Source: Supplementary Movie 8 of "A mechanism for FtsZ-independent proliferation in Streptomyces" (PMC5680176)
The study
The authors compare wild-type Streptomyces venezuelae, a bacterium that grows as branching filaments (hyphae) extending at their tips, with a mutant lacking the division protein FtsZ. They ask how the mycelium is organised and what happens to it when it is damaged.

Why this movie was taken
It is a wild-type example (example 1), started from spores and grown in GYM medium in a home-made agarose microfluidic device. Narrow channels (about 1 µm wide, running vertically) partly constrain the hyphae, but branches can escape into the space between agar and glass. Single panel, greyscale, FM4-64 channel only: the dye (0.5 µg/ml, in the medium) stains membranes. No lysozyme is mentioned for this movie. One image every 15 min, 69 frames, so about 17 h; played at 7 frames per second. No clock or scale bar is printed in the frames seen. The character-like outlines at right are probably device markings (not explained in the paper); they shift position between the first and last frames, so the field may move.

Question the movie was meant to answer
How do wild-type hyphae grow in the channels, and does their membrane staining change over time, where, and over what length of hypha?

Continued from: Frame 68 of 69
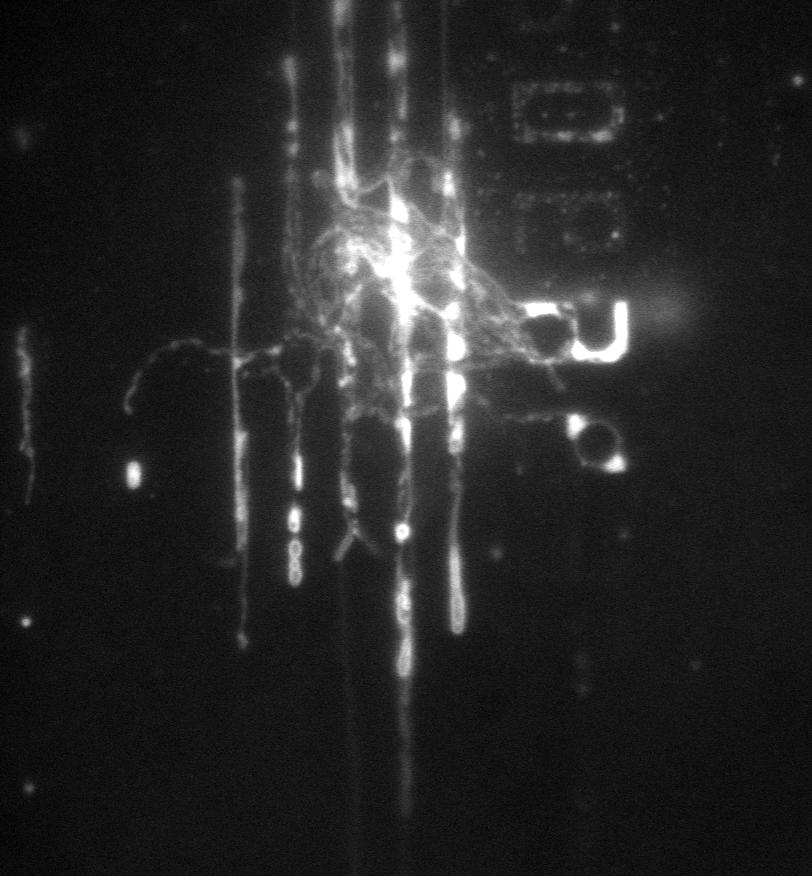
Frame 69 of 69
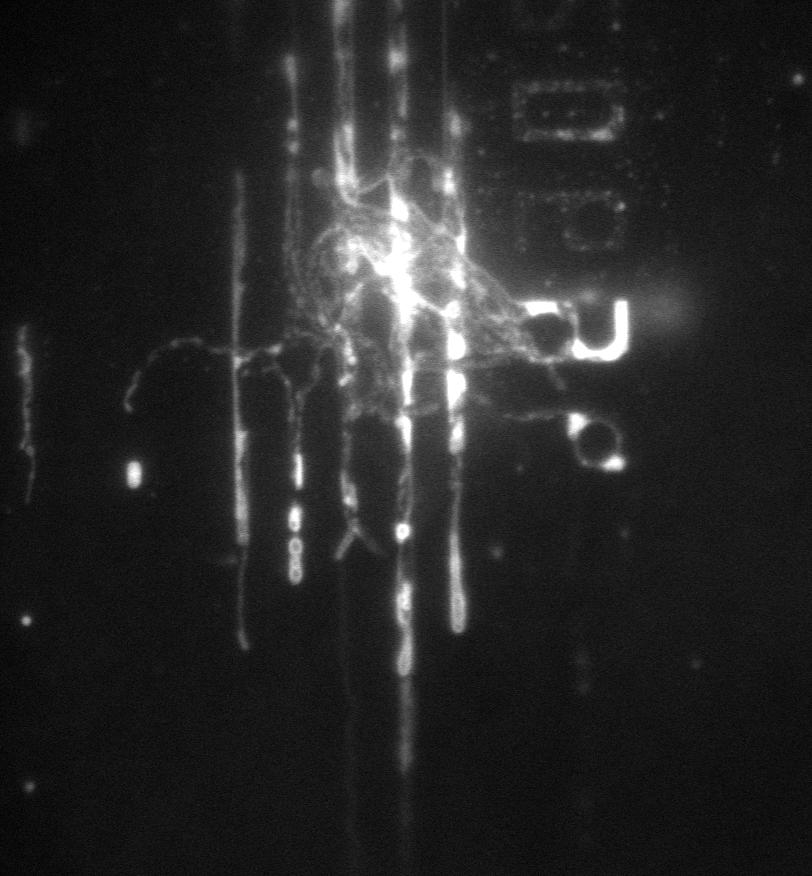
The mycelium shows no further collapse and no regrowth in this last interval; only its spilled membrane is still moving. The faint tail of the long central stream draws back by about four hyphal widths. In the channel crossing the left arm, the end bulb flattens into a thread as the broader stretch above shortens slightly. Surface tension or slow flow of lipid probably explains this, without any living tip.

The outer left hypha remains a beaded ghost. The fork's short left prong keeps its outline but has not grown since the injury, and bright field shows it as pale as the other emptied walls.

Overall, this mycelium grew for about 12 hours by tip extension and branching, was injured everywhere at once, then lost its membranes unevenly but its contents throughout. With no septum seen and no part surviving, that fits one connected cytoplasm, and the matching film's caption points to the ftsZ mutant. It should not be read as wild-type compartments containing damage. The trigger remains unknown.

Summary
*Streptomyces venezuelae* grows by adding wall and membrane at hyphal tips and multiplying those tips by branching; in other work DivIVA organises this growth and FtsZ directs septation. The starting filament extended slowly for about 2 h, had four tips by 4.5 h and about eight by 6.75 h. Its older hook and kink kept their shape while new branches emerged, as expected of polar growth. Growth accelerated until 12.25 h: leaders gained about two to three hyphal widths per 2.25 h at first and over four per hour at the end.

By 12.5 h the whole mycelium had been injured. Tips retracted, FM4-64 saturated the core and short outer stretches, and membrane elsewhere brightened too, by about half in the outer left hypha. Growth never resumed. By 13.75 h membrane debris filled channels and recesses. Membrane outlines then collapsed piecemeal, and the outer left hypha emptied through its tip at about 15 h. A matching bright-field film shows every hypha losing density together from about 14 h, inside walls that still stand. No part visibly survived. The trigger is unknown.

This is probably not wild type. The bright-field film of this mycelium is captioned as ftsZ-mutant fragments, no spore body or septum is visible here, and a film captioned as mutant bright field is really an FM4-64 film with spores and septa. The captions appear to be out of step.

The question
Answered for this mycelium, but probably not for wild type. Growth by tip extension and branching is clear in frames 1–50. Bright field shows several leaders lying along channels while others cross them, so confinement was incomplete.

Membrane staining rises suddenly at frames 50–51. The brightest signal is in the core and in stretches about two to four hyphal widths long, often near branch points, with spots at some tips. A weaker rise extends beyond them, so the bright stretches do not mark the limit of injury. Core saturation prevents length measurement there, and without a scale bar micrometre lengths would be estimates. Frames 56–69 show leakage and collapse, so late brightness does not measure living compartments.

In the septate films labelled wild type, FM4-64 lights whole hyphal segments while neighbours stay dim and growth continues nearby. The film captioned mutant example 2 instead shows scattered bright patches, general arrest and lysis, as here.

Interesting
1. Separate regions were injured within one 15-minute interval and the whole mycelium emptied. An unseptated, connected cytoplasm could spread one breach everywhere; in other work, hyphae without cross-walls are prone to lysis (PMC8748795). The timing is clear, the genotype probable. Confirm it from the original files or by sequencing, then wound one hypha by laser in both strains with a cytosolic reporter.

2. The bright stretches have sharp ends although no septum is seen. They might be membrane that resealed or piled up, or cross-membranes like those reported to block diffusion without FtsZ in another *Streptomyces* (PMC4909990). If so, they did not save this mycelium. Test with electron microscopy and photobleaching across the stretches during injury.

3. The outer left hypha's membrane withdrew from core to tip over about 30 minutes and left as a compact, dense body. Internal pressure, contraction of cytoplasm or membrane tension might drive it. Debris is likely, but a viable wall-less cell cannot be excluded. Test for DNA, membrane potential and regrowth in osmoprotective medium.

